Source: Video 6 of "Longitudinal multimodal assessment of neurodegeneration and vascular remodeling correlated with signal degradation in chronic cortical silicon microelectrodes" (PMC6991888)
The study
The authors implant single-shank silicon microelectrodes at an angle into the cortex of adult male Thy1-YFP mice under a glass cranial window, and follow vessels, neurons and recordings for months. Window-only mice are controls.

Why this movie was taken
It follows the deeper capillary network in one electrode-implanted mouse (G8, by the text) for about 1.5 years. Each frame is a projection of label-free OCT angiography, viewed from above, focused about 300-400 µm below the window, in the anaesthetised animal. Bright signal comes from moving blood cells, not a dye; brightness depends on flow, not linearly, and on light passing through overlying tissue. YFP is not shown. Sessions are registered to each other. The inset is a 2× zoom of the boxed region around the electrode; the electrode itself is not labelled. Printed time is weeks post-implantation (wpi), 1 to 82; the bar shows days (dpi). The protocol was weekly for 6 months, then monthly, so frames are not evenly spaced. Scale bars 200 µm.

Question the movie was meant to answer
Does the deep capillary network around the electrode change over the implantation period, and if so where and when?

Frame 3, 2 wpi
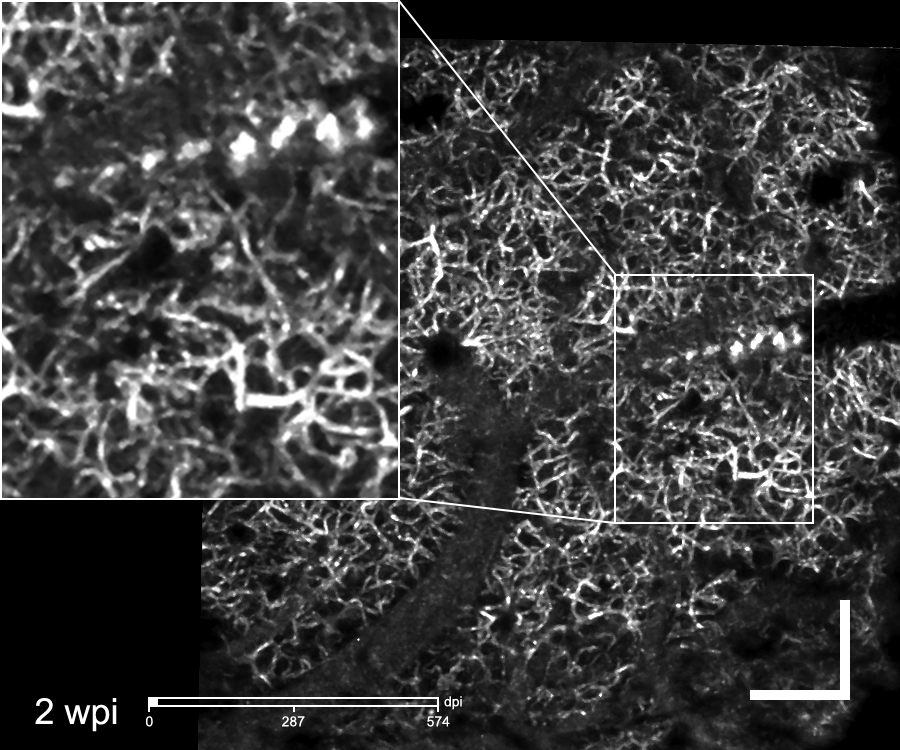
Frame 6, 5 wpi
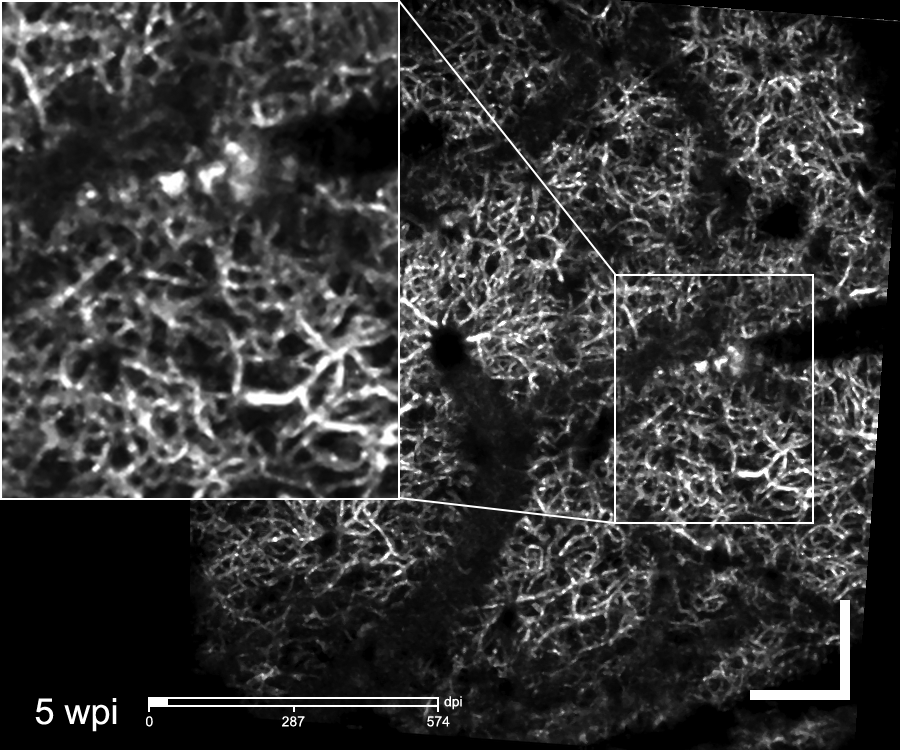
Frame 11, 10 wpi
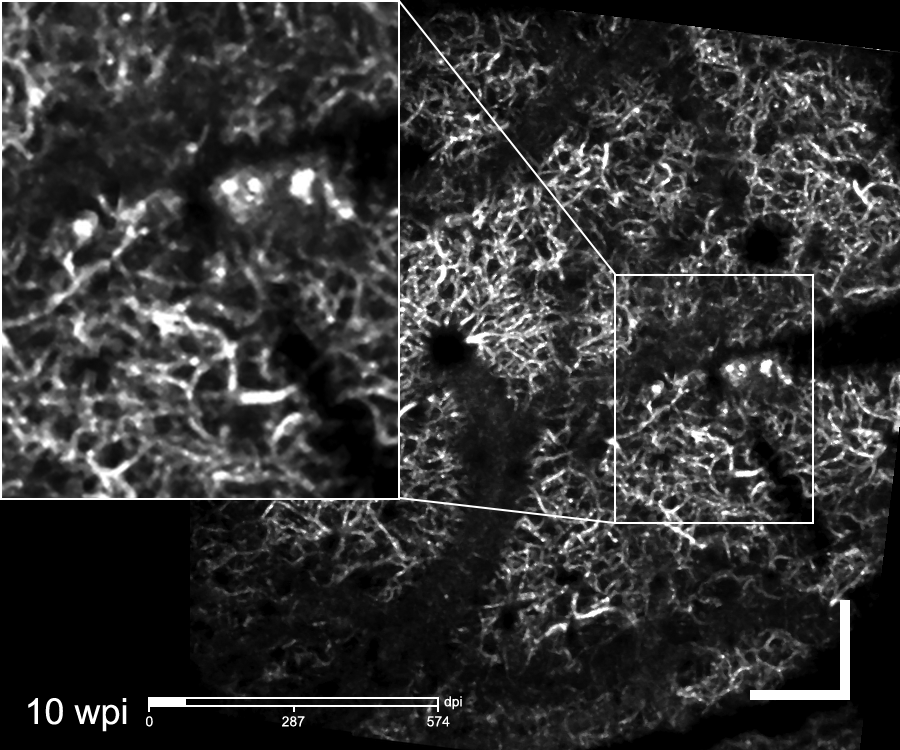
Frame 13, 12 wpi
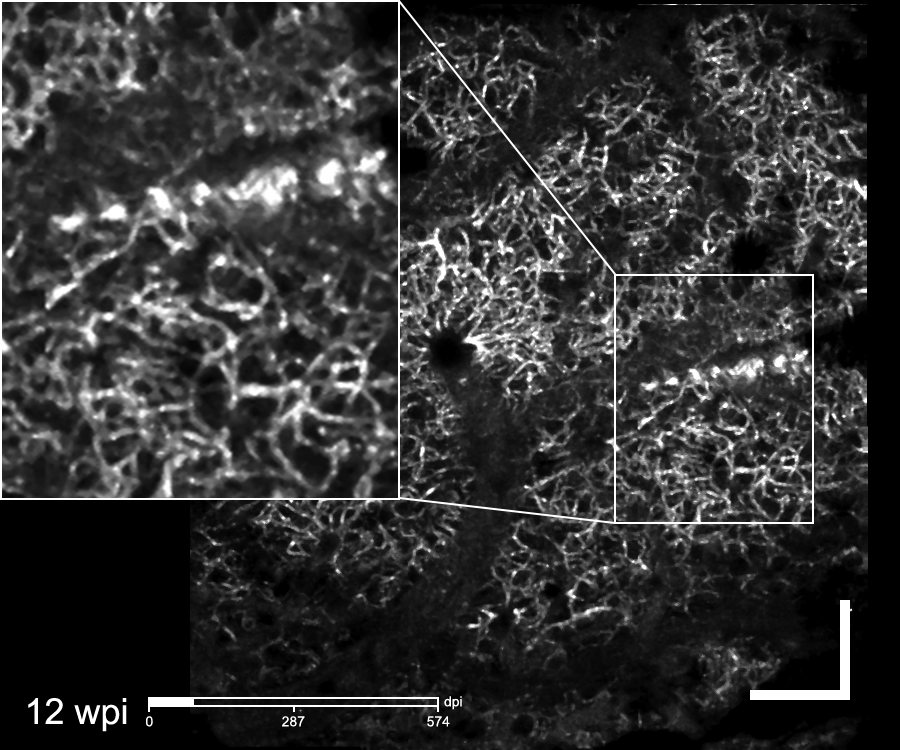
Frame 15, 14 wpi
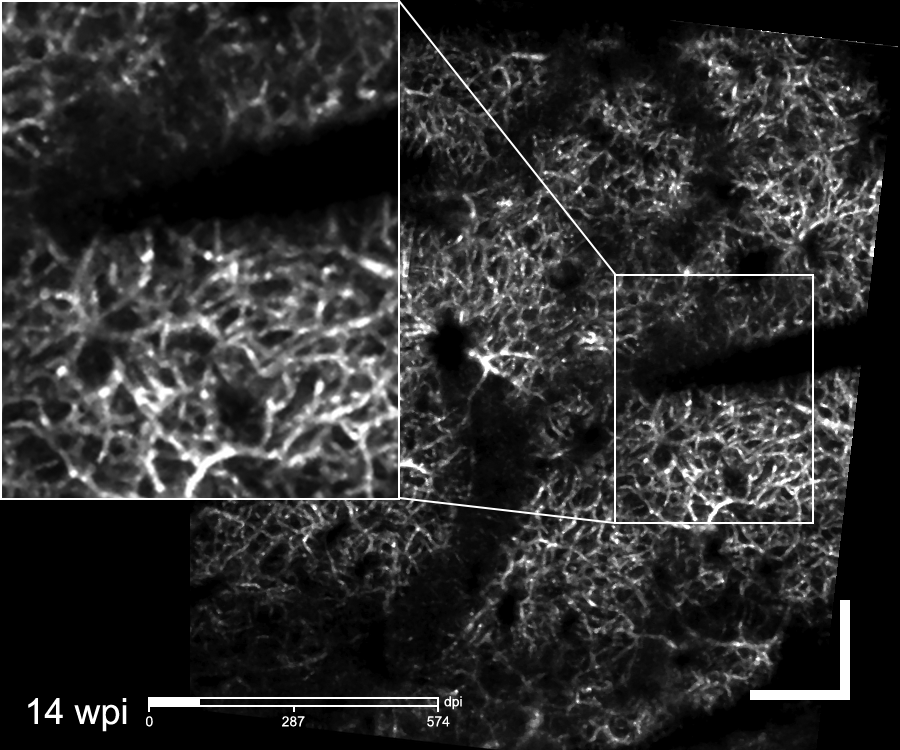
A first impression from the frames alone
The chronic shank moves sideways through or with the cortex for months, with a late jump. Seen: the row approaches the thick vessel and then advances over former lattice, while the distant penetrating vessel is nearly stationary; the notes estimate about 120 µm by 54 wpi and more by 82 wpi. Movement is slow for a year, then abrupt around 75 wpi. A depth change through an angled shank should slide the spots along the shank, not sideways. Inference: creeping tethering forces, skull or dura growth, or tissue remodelling move the device. This means fixed distance bins around the electrode sample different tissue over time.

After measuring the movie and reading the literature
Brain electrode creeps sideways; authors already plotted it
A stiff electrode in one mouse's cortex crept sideways relative to nearby capillaries for over a year and then moved faster around 66-75 weeks, as the authors already plotted, although the movie's scale suggests their printed distances are about half the true ones.

Two things could not be tested: what pushes the electrode, and its full 3D path, because the movie is a projection without a skull reference.

What is seen, in one animal, is clear. In G8 the shank moves across its own axis relative to nearby capillaries. Its lower edge advances about 130 pixels between the first session and 75 weeks, about 260 µm. The contact row agrees through 42 weeks. It moves faster in the first weeks, then about 1 pixel per week, then about 100 µm between 66 and 75 weeks. One frame warns against trusting the edge alone: at 29 weeks flow drop-out displaces it by about 40 pixels, and it returns. The late step does not return.

Registration does not explain the step. From 70 to 75 weeks seven usable blocks move 4 pixels or less in the direction of the step, while the edge moves 29. Four blocks could not be matched, two of them just ahead of the shank, so local tissue motion during the step is unknown. Between 33 and 70 weeks the shank moves 39 pixels; three of three blocks ahead stay within 3, and two of two behind move 9, no more than distant tissue does. The device therefore moves mostly through the bed in that period. Tissue sliding past a fixed shank would look the same.

This is already published. Fig. S2 is titled 'Slow migration of electrodes through cortical tissue over time' and plots G8 with its late step, plus five more animals. The sharp step is in one of six. G18 moves about 150 µm in its own movie, without such a step. The large-region mask was drawn around the whole migratory region; whether the annuli follow the tip is not stated in what I read.

One residue is worth a correction query. S2 panels have the movie's proportions. Scaled to the movie, the drawn start tips land on the device in two of two animals, the G18 end tip does too, and the G8 end falls in the late bright zone. Across six of six animals the drawn displacement is 0.81-1.17 movie pixels per printed micrometre, whereas true micrometres would give 0.5. G26 is the outlier at 0.81, as its printed total exceeds its last plotted point. The simplest reading is that the printed distances are 2-µm pixels and movement is about twice as large. Against this, coordinates were read by eye, the S2 bar is unlabelled, and printed values fit a 100 µm bar internally. The authors' tip coordinates would settle it. The nearest other paper opened, PMC7011942, measures displacement during insertion only.

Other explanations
Registration drift: against, shank 29-39 px in y while matched blocks move 4 px (jump) or 10 px (33-70 wpi) at most in y; about 5% as the main cause, but contributes up to about 20 px in principle (SV2).
Depth change along an angled shank: moves contacts along the row, seen as varying contact number and x; cannot shift the row across its axis unless the shank is also tilted; about 5%.
Head or window tilt: should move the shank and capillaries together; the slab is thick (200 µm), so a part is possible; about 10%.
Tissue moving past a skull-fixed shank: identical in pixels, no skull reference; about 25%, and this leaves relative migration true.
Late step as shadow or flow drop-out: 29 wpi shows that the edge can jump by about 40 px and return through drop-out, which counts against trusting one frame; but the step holds at 75, 78 and 82 wpi, and the authors' hand-picked tip steps too; about 10%.
For S2 scale: S2 bar is 100 µm and panels are cropped at twice the zoom. The printed distances fit a 100 µm bar internally, but the start tips then would not fall on the movie's tips; about 15%. The drawn shank width is not a good test because the probe tapers (123 µm is its maximum).

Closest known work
PMC6991888 (opened, source): same animal, same migration, same step. Left as new: only the apparent factor-of-two scale error and, in one animal, the comparison with flanking tissue.
PMC7011942 (opened by keyword): same group, tissue displacement by optical flow during acute insertion, hours; not chronic migration.
PMC5688150 (opened by keyword): silicon probe at 30 deg under a window, two-photon over weeks; my words found no migration measurement.
PMC4784879 (opened by keyword): immobile probes, small displacement inferred from units over 4 days; probe not imaged.
Other hits in checks read as abstracts only.

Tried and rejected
Automatic row fitting after 42 wpi (few contacts). Direct long-gap matching 23-54 and 37-70 wpi (near null). Chaining through 29 wpi (about 0.3; restarted at 33). Tissue tracks before 17 wpi (spurious jump at 12-15 wpi). Far-field registration at 82 wpi (null level). Blocks crossed by inset lines (false matches). Shank width in S2 as a ruler, used in my first draft (dropped: outline schematic, probe tapers). Edge-versus-printed-curve slope 1.18 px per µm, r=0.95 (kept only as support: edge, not tip; curve read by eye; three sessions, 14, 29 and 78 wpi, left out).

